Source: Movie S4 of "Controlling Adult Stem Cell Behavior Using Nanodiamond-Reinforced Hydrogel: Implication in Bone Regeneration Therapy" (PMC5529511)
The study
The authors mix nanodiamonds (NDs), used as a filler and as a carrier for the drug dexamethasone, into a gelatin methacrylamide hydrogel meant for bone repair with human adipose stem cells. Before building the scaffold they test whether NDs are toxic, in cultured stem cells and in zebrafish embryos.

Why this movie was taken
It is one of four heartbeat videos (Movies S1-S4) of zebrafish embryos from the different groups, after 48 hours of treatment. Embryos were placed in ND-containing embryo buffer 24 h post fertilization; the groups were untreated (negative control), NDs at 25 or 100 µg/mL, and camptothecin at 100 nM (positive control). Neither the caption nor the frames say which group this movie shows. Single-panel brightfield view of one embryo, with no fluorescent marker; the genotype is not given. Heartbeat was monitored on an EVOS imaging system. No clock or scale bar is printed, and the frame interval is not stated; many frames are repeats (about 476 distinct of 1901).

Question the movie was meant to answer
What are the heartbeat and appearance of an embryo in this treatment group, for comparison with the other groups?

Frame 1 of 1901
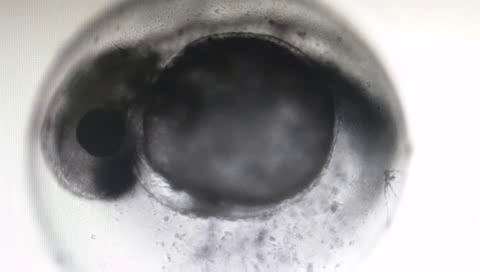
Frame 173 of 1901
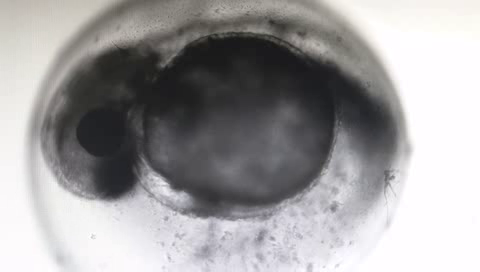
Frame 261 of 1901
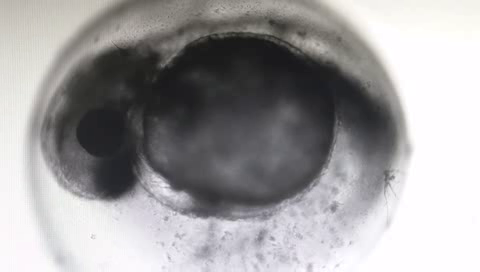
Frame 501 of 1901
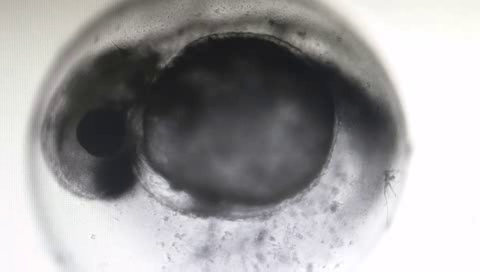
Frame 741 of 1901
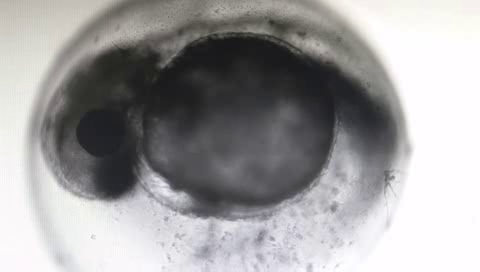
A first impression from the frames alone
The heart beats slowly but very regularly, about once every 25 file frames, with no dropped beat. Frames: the tissue rounds, flips to a lined shape and settles about 75 times with nearly constant spacing and no fading. At 25-30 frames per second this would be about 60-70 beats a minute, below the cited untreated values even for a 24 h embryo (PMC13262856), so delay alone would not explain it. Inference: the pacemaker itself runs slowly, through cooling, a chemical effect or damage, while conduction and contraction stay dependable. A dying or energy-starved heart would more likely falter. File speed is unstated, so the absolute rate is conditional.

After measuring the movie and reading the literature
Camptothecin-treated fish embryo's heart beats slowly but evenly
The unhatched zebrafish embryo in this movie, which appears to be the paper's camptothecin-poisoned control, has a heart that beats about 74 times without a skipped beat and probably at less than half the rate of the likely untreated fish; the paper already plots that slowing.

The heartbeat described is real. Between the second eye and the yolk, the tissue repeats the same shape cycle 74 times; 0 of 73 intervals is doubled, and the spacing averages 25.2 file frames. The same detector caught 20 of 20 missing beats that I inserted, and the measured spread (CV 0.077) is what a regular beat, with jitter of about 4% or less, would give when only every fourth frame is seen. Beat height does not fall. Yolk, eye, dorsal tissue and debris show no such rhythm. There are small blemishes: the rate wanders by a few percent, and mean brightness alone counts the beats badly.

Whether it is slow cannot be read from this file, which has no clock. Movie S1, a hatched fish in clean medium and so probably the untreated control, has two strong heart lines at about 8 and 12 file frames per beat; either makes this embryo at least 2.2 times slower if playback is equal. A third, weaker line at 27 frames would erase the difference; I judge it an alias, without certainty. The other two movies could not be measured.

The source paper settles more. Its Fig 3D positive-control panel appears, by eye, to show this same embryo, and Fig 3E plots that camptothecin group at roughly 27-33 beats per minute against about 132 untreated. The slowing is therefore a published result. A mismatch remains: setting S1 to 132 puts this embryo at about 41-61, faster than the plotted mean unless S1 is read by its alias. With n = 3 and no stated frame rate or counting method I cannot resolve that. The panel says 24 h and the movie 48 h.

The first reader's interpretation is partly supported. A chemical effect fits best; cooling or slowed playback alone are unlikely. Developmental delay is not excluded: the embryo is unhatched, and camptothecin lowers heart-development gene terms (PMC11565048). The quoted 106 beats per minute at 24 h is confirmed (PMC13262856), but rate depends strongly on temperature (PMC7005164), which is not given. Pacemaker and conduction were not separately seen, so that mechanism is untested.

What the paper leaves unsaid is the evenness of the beat. That is one embryo in a positive-control group. Cisplatin leaves zebrafish heart rate comparatively preserved (PMC13600024), so slowing is not a rule for DNA-damaging drugs, but nothing here explains the contrast. Score low.

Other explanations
(1) Developmental arrest or delay as the main route, no direct pacemaker effect. For: this embryo is unhatched while S1-S3 look hatched; camptothecin lowers heart-development gene terms (PMC11565048). Against: untreated 24 hpf rate is 106 +- 14, above 32-71; weak, since a heart just starting to beat is slower (general knowledge) and temperature is unstated. 45%, compatible with the best explanation. (2) Cooling. For: rate depends strongly on temperature, none is given. Against: groups in Fig 3E differ under the same stated protocol. 7%. (3) Slowed playback only. For: no clock. Against: S1 probably faster in the same file format and length; paper's own counts show slowing. 6%. (4) Aliasing of a faster beat by every-4th-frame decoding: needs 3-5 file frames per beat. Against: contradicts Fig 3E. 3%. (5) Codec rhythm: a 12-frame line exists at 1/3 cycle, but the beat is at 0.16 and confined to the heart. Under 1%. (6) Slow pacemaker with intact conduction (first reader): compatible with regularity, but conduction was not measured. 15%.

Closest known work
Nearest: PMC5529511 (source; opened): same group, slow rate as bars of n = 3; left as new only the beat-by-beat evenness of one embryo. PMC11565048 (opened): camptothecin 1 uM for 4 h at 24 hpf, p53/apoptosis genes up, heart-development terms down; no heart rate in the passages read; higher dose, shorter exposure. PMC13262856 (opened): untreated 106, 137, 171 beats/min at 24, 48, 72 hpf; reference only. PMC7005164 (opened): untreated unhatched zebrafish, to about 210 beats/min at 28 C, strong temperature dependence. PMC13600024 (opened): cisplatin, another DNA-damaging drug, leaves heart rate comparatively preserved. PMC2664803 (not opened; abstract): method for heartbeat regularity.

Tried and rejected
Mean-brightness peak finder: 58 irregular peaks, missed beats because contraction redistributes light; replaced by principal components. Modelling S1's three lines as aliases of a live-view refresh gave many solutions, so its period stays a range. Heart search in S2 and S3 failed. Frames between every 4th not available. Literature: three searches for camptothecin or related drugs with zebrafish heart rate found no paper measuring it; one on nanodiamonds found none closer.

